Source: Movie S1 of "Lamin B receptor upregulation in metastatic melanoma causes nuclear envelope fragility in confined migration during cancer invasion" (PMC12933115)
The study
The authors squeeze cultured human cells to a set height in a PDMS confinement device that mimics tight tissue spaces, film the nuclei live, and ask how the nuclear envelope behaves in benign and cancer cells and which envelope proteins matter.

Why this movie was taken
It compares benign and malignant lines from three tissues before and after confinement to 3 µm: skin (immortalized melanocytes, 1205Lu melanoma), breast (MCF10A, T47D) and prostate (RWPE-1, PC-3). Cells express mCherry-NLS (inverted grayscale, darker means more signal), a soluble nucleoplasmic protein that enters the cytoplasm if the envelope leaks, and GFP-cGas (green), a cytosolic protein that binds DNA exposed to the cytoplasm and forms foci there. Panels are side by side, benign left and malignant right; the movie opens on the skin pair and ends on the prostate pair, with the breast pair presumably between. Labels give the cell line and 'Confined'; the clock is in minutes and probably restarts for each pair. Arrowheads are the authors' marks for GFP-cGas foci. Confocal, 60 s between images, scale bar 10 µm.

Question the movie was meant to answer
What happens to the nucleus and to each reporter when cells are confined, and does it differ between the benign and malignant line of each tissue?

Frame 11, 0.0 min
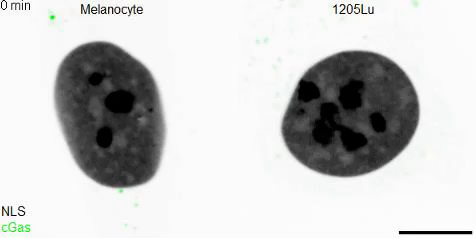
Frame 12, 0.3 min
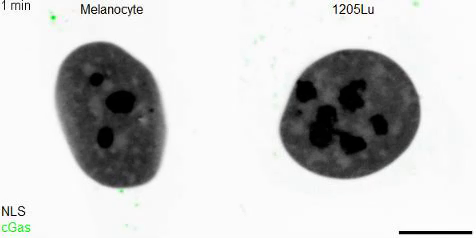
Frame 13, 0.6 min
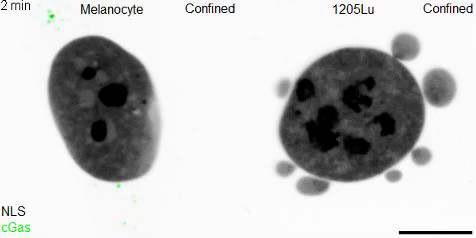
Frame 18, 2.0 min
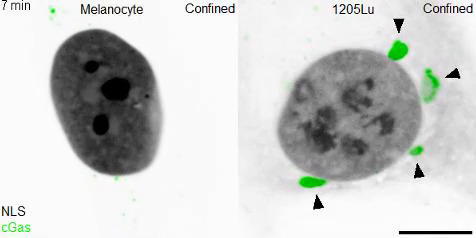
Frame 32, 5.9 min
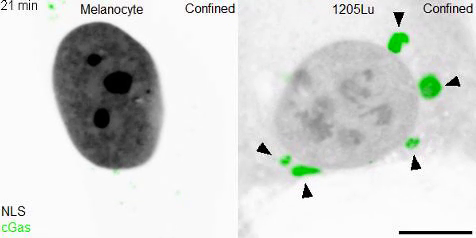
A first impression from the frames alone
One bleb stays inflated and NLS-filled while its neighbours have burst and the nucleus is leaking. Seen: at 5 min the last large bleb is still round and full of mCherry-NLS, although the other blebs have mostly collapsed and NLS already hazes the cytoplasm. It bursts only at 6-7 min and gains its own cGas focus by about 8 min. If all blebs shared nuclear pressure through open necks, the first burst should have deflated the rest. Inference: narrow or chromatin-plugged necks may isolate each bleb hydraulically, or each bleb may fail by membrane exhaustion rather than by shared pressure. Rupture would then be a set of separate local events, and one leak would not act as a safety valve.

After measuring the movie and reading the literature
Nuclear bubbles burst one by one when squeezed
In a squeezed melanoma nucleus, one membrane bubble stayed inflated for at least two minutes after the first bubble burst, and it lost dye in step with the leaking nucleus, so it did not look sealed off; pressure itself was not measured.

The tests that would settle the mechanism, bleaching the surviving bleb, laser-opening one bleb and fast z-stacks, cannot be run on these movies. What follows separates what is seen from what is inferred.

Seen: squeezing a melanoma nucleus to 3 um raises about seven NLS-filled blebs. A flat lower bleb bursts between 3 and 4 min. Most others collapse by 5 min. The lower-left bleb is still round at 5 and 6 min, gone at 7, and has its own cGas focus at 8. The first reader's observation is correct. Staggered bursting appears in 3 of 3 cells scored (Movie S1, S2 WT, S2 non-targeting siRNA) and in the Fig. 4A cell.

The surviving bleb grew from 4.5 to 10.9 um2, then measured 10.6. From 4 to 6 min it lost 27% of its NLS and the nucleus lost 27%. A sealed bleb should have kept its NLS. The nucleus was steady before bursting (201, 200, 200), so bleaching is a poor explanation. In this one bleb, 1 of 1 measured, the neck therefore looks open to a soluble protein, against the reader's sealed-neck idea. It may still resist bulk flow.

Several measurements limit this. Most blebs collapsed within one minute of the first leak, so bursts are clustered and independence is untested. The survivor stopped growing as its neighbours burst, which fits partial pressure loss. One siRNA-control bleb shrank. Two other S1 blebs drifted in NLS ratio before bursting. No clean sealed bleb was available as a control. A new bleb inflated after rupture in the S6 control, but none was noticed in four other ruptured controls, and NLS loss had paused there, so resealing is possible. 'One leak is no safety valve' holds only as: it did not deflate this survivor.

Inferred: the plate keeps squeezing, chromatin slows the leak, and the outer-membrane bleb has little recoil. The nuclear body itself kept about 97% of its area while leaking, so an open neck need not mean collapse.

The source shows staggered bursting in Fig. 4A without discussing it in the passages read; Figs 3 and 5, the Appendix figures and Movie S4 were not opened. The nearest paper opened, PMC8928808, already argues that multiple ruptures on one nucleus fit independent probabilities, and PMC13761373 shows blebs persisting through repeated ruptures. What remains is one live example of exchange without deflation, at one plane and 60 s sampling: a modest new case.

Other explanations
1. Sealed or chromatin-plugged neck (first reader). For: no deflation. Against: NLS falls 27% with the nucleus. Full sealing 10%. High resistance to bulk flow with an open path for diffusion is not excluded: 35%, overlapping with the best explanation.
2. The holdout leaks through its own small hole, mimicking coupling. For: invisible in one plane. Against: steady ratio; no green in it at frames 16-17. 12%.
3. Bleaching or display scaling dims both. Against: 201, 200, 200 before bursting; melanocyte 203 to 196 over 8 min, possibly a separate acquisition. For: cytoplasmic NLS later falls too (23 to 6). 10%.
4. Reseal, re-pressurise, burst again. Fits S6: nucleus 138, 141, 144 at 5-7 min, then 131, 121, 117. Poor for S1, where NLS falls in every frame from 14. 10% for S1, 50% for S6.
5. Shared pressure with partial relief: growth stalls at 10.9 then 10.6 um2 and the nuclear body loses about 3%. Complete deflation is ruled out for the holdout; partial relief is not, 40%, and is compatible with the best explanation.
6. One burst triggers others (clustering within a minute). Not excluded, 25%; needs sub-second imaging.
7. Focus drift or repeated frames. Against: checks. 2%.

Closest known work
Nearest: PMC8928808 (opened by keyword). It has a section headed 'Multiple ruptures in the same nucleus conforms to independent probabilities' and argues that persistence of one bleb should be independent of further ruptures if curvature outweighs pressure. Same: several local ruptures on one nucleus. Differs: counts of lamin-B-deficient blebs or scars, no live burst order or neck exchange in the passages read.
PMC13761373 (opened by keyword): blebs are plastic, long-lived and persist through repeated rupture. Differs: MEF blebs over hours, not ONM blebs under 3 um confinement.
PMC12583611 (opened; searched terms absent). PMC12669966, PMC4962089, PMC7529418: abstracts only. PMC4833568 unavailable.
Left as new: one live bleb that tracks nuclear NLS without deflating after its neighbours burst.

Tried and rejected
Fixed-threshold areas fall artificially as NLS dims; replaced by half-maximum areas with 40-60% checks. Right-hand bleb merged with the nucleus and its area was discarded. NLS spheres in the S6 MbCD cell were tried as a sealed control: the left one fell about 21% against about 36% in the nucleus from 2 to 9 min, then vanished; it began near saturation, so this does not validate the exchange test, which therefore lacks a clean sealed control. S2 NLS ratios were not used (WT saturated, siNT has nuclear GFP, later masks fail). S2 areas: bottom blebs 562 to 873 px (WT) and 689 to 1043 px (siNT) from 4 to 6 min, but 2-min sampling cannot put that growth after the first burst; siNT lower-left 430 to 295 px goes the other way.

